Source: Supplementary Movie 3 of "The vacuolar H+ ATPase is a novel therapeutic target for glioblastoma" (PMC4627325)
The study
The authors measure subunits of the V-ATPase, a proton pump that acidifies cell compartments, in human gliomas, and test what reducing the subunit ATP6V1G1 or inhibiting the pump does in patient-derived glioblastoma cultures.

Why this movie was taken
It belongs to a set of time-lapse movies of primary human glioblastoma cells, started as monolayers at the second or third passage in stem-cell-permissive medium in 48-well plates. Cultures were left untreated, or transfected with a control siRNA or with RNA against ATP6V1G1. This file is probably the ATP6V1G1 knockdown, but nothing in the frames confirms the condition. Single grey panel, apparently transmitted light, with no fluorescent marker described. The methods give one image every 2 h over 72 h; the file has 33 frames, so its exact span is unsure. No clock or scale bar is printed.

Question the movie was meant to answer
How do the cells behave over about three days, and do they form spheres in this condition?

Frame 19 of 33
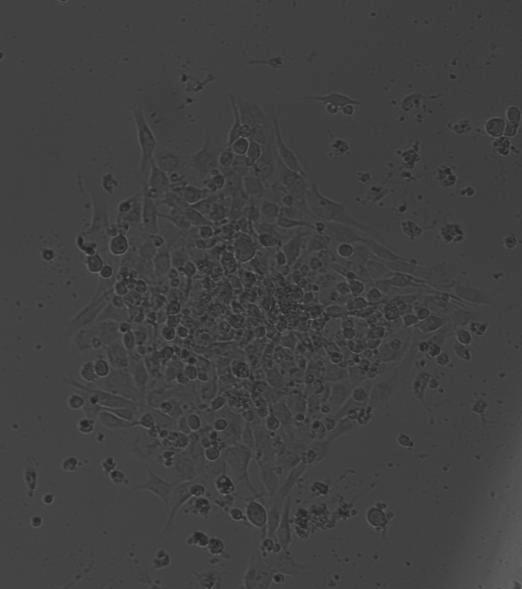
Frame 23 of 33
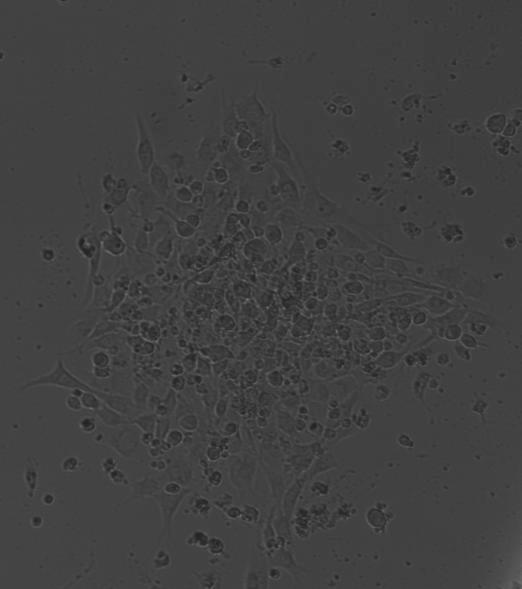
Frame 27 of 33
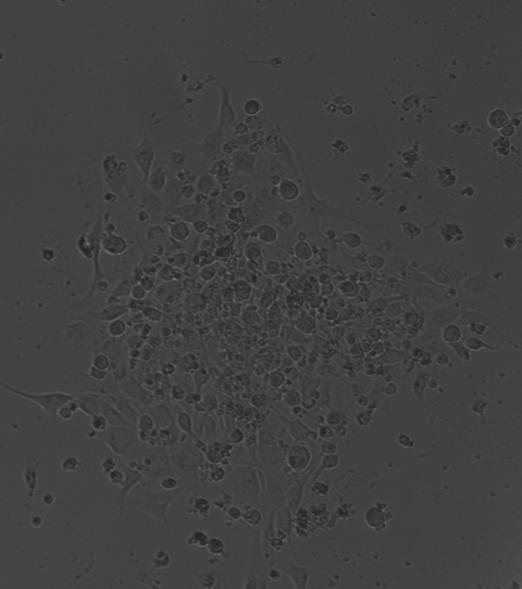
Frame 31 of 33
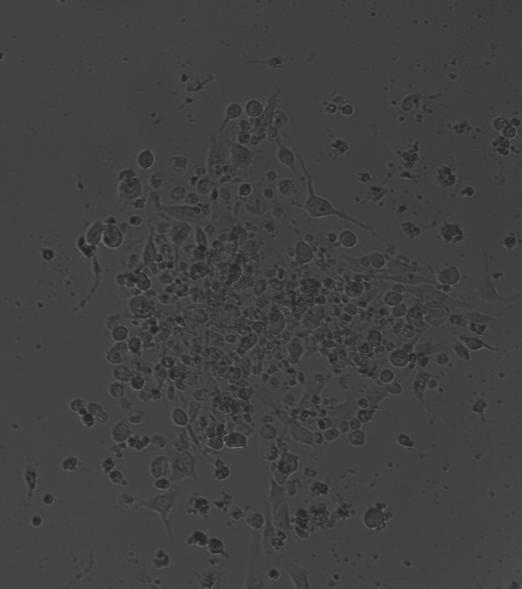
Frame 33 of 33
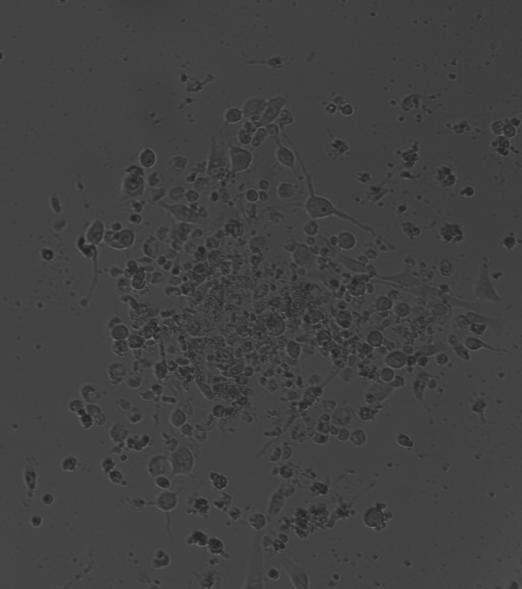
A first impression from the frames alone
Large cell with an inner outline deforms, rounds again, then breaks up: possible cell-in-cell structure or living vacuolated cell. Seen: a large round body with an internal contour appears in frames 24-25. It becomes angular and drawn toward the stalk around frames 29-31. In frame 32 it is compact again with a bright rim and dark contents, and by frame 33 only smaller bodies and granules remain. The notes treated it as simply staying round. Inference: deforming and re-rounding suggests a cell still under cortical tension rather than an inert corpse. Entosis-like enclosure, a large vacuole, or a polyploid or mitotically delayed cell would all fit. Both entotic degradation and vacuole swelling depend on endolysosomal acidification (established knowledge), so this structure matters for a V-ATPase study. The condition is not confirmed and one cell proves nothing.

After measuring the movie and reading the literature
A rounded tumour cell deforms, shrinks, probably dies
One brain-tumour cell rounds up, is briefly stretched, then shrinks and darkens to a small remnant; this most resembles ordinary cell death, although one focal plane cannot tell whether a second cell was hidden inside it.

No membrane label, z-stack or death marker was recorded, so neither enclosure of a second cell nor the form of death can be tested here. A closed-ring test that I ran failed its own artificial positives. What follows concerns one body.

The first reader saw a large round body with an inner outline deform, round again and break up, and suggested a cell-in-cell structure or a living vacuolated cell. The body is real. The field is steady, the dark patch inside turns smoothly, and matches as good as the tracked ones occurred at 0 of 80 random places for frames 31 to 32 and 1 of 80 for 32 to 33. Before frame 24 a flat cell occupies the place. The axis ratio rises from 1.04 to 1.31 at frame 30 and returns to 1.11 at frame 32. The return is not a recovery: area, steady until frame 30, falls from 377 to 280 px at frame 32 and 118 px at frame 33 while the contents darken; a static body keeps its size. Neighbours retract at the same time, so passive pulling explains the stretch as well as active tension does.

The inner outline is visible as a dark patch beside a paler area. Whether it closes into a ring is undecided; compression blocks of 8 px limit a 22-px body.

The other movies give one example each. In s002 an isolated cell seen spread at frame 18 is round with a dark inner part at frame 19 and a smaller lobed body at frame 20. In s003, matching the control row of Fig. 4A by eye, a bigger body falls from 623 to 326 px, but then measures about 390 px and round again, so this match is imperfect. In the main movie, of three other readable bodies one collapses, one is unchanged, and one with an inner spot changes shape without collapsing. No rate or knockdown effect follows.

I judge rounding followed by apoptosis-like shrinkage most likely, at about 70%. The paper reports bulk apoptosis after knockdown in neurospheres, but not in differentiated monolayers, so this is context and not proof. Methuosis fits poorly because the cell shrinks. Entosis is documented with proven enclosure, and V-ATPase control of inner-cell fate is already published. Enclosure remains possible at about 12%. Nothing new is established; two membrane reporters, z-stacks and a caspase marker would decide.

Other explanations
1. Cell-in-cell (entosis, cannibalism or an engulfed corpse), about 12%. For: off-centre dark patch, pale remainder, 12-px dark remnant; ring score higher than in the static body (uninformative test). Against: no second cell seen entering in frames 20-24, though 2-h steps could miss it; similar interior in a cell seen spread one frame earlier in s002.
2. Mitotic rounding with arrest, then death, about 10%. For: flat cell rounds and stays round about 9 frames. Against: no plate or division seen; no significant cell-cycle shift reported in Supplementary Fig. 8D, which is bulk data.
3. Large vacuole or methuosis-like swelling, about 5%. For: pale region. Against: shrinkage and darkening; methuosis is described without shrinkage or condensation.
4. Other, including overlap of two cells in projection or a wrong link at frame 33, about 3% as the whole story; overlap may still contribute to the inner outline. Shrinkage by frame 32 does not depend on the last link.

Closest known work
PMC4627325 (opened, passages and figures): source; bulk apoptosis after knockdown; no single-cell account found.
PMC7822940 (opened, passages): nearest for the proposed mechanism. Blocking vacuole acidification, or knocking down ATP6V0A2 or ATP6V1A, reduces entotic death and shifts inner cells to apoptosis. Same: V-ATPase and fate of enclosed cells. Differs: proven enclosure, pH sensor, other cell lines, other subunits.
PMC5624876 (opened, passages): time-lapse of entosis in A431 and MCF7; inner cell shrinks in a vacuole over hours, outer cell rounds then flattens. Here enclosure is unproven and no flattening follows.
PMC3118192 (opened, passages): methuosis in glioblastoma cells; rounding with large vacuoles but no shrinkage or condensation. Here the cell shrinks and darkens.
PMC8534218 (opened, passages): cell-in-cell types look alike.
PMC11740391 (opened, passages): bafilomycin in glioma stem cells; no match in the passages read.
PMC10329692 (abstract only): stressed neuronal cells can recover from blebbing, so shape alone does not fix the point of death.
Left as new: nothing established; only an unproven possibility of enclosure in an ATP6V1G1-depleted glioblastoma culture.

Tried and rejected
Drift and repeated frames: none. The first static control missed its target and was replaced. A search in a check returned no numbers; rerun in a check, its candidates (14-46 per frame) include crowded texture and are not used as a rate. The closed-ring test scored the body above the static body but could follow the outer rim and did not separate artificial rings, so it is rejected in both directions; my earlier statement that no closed ring was found is withdrawn. In the seven-row sheet of a check, two bodies lay in unreadable crowding and one row missed its cell, leaving three readable. The s002 outline at frame 7 (780 px) and some spread frames follow the wrong edge. The s003 body was followed by eye and the link after frame 22 is uncertain.

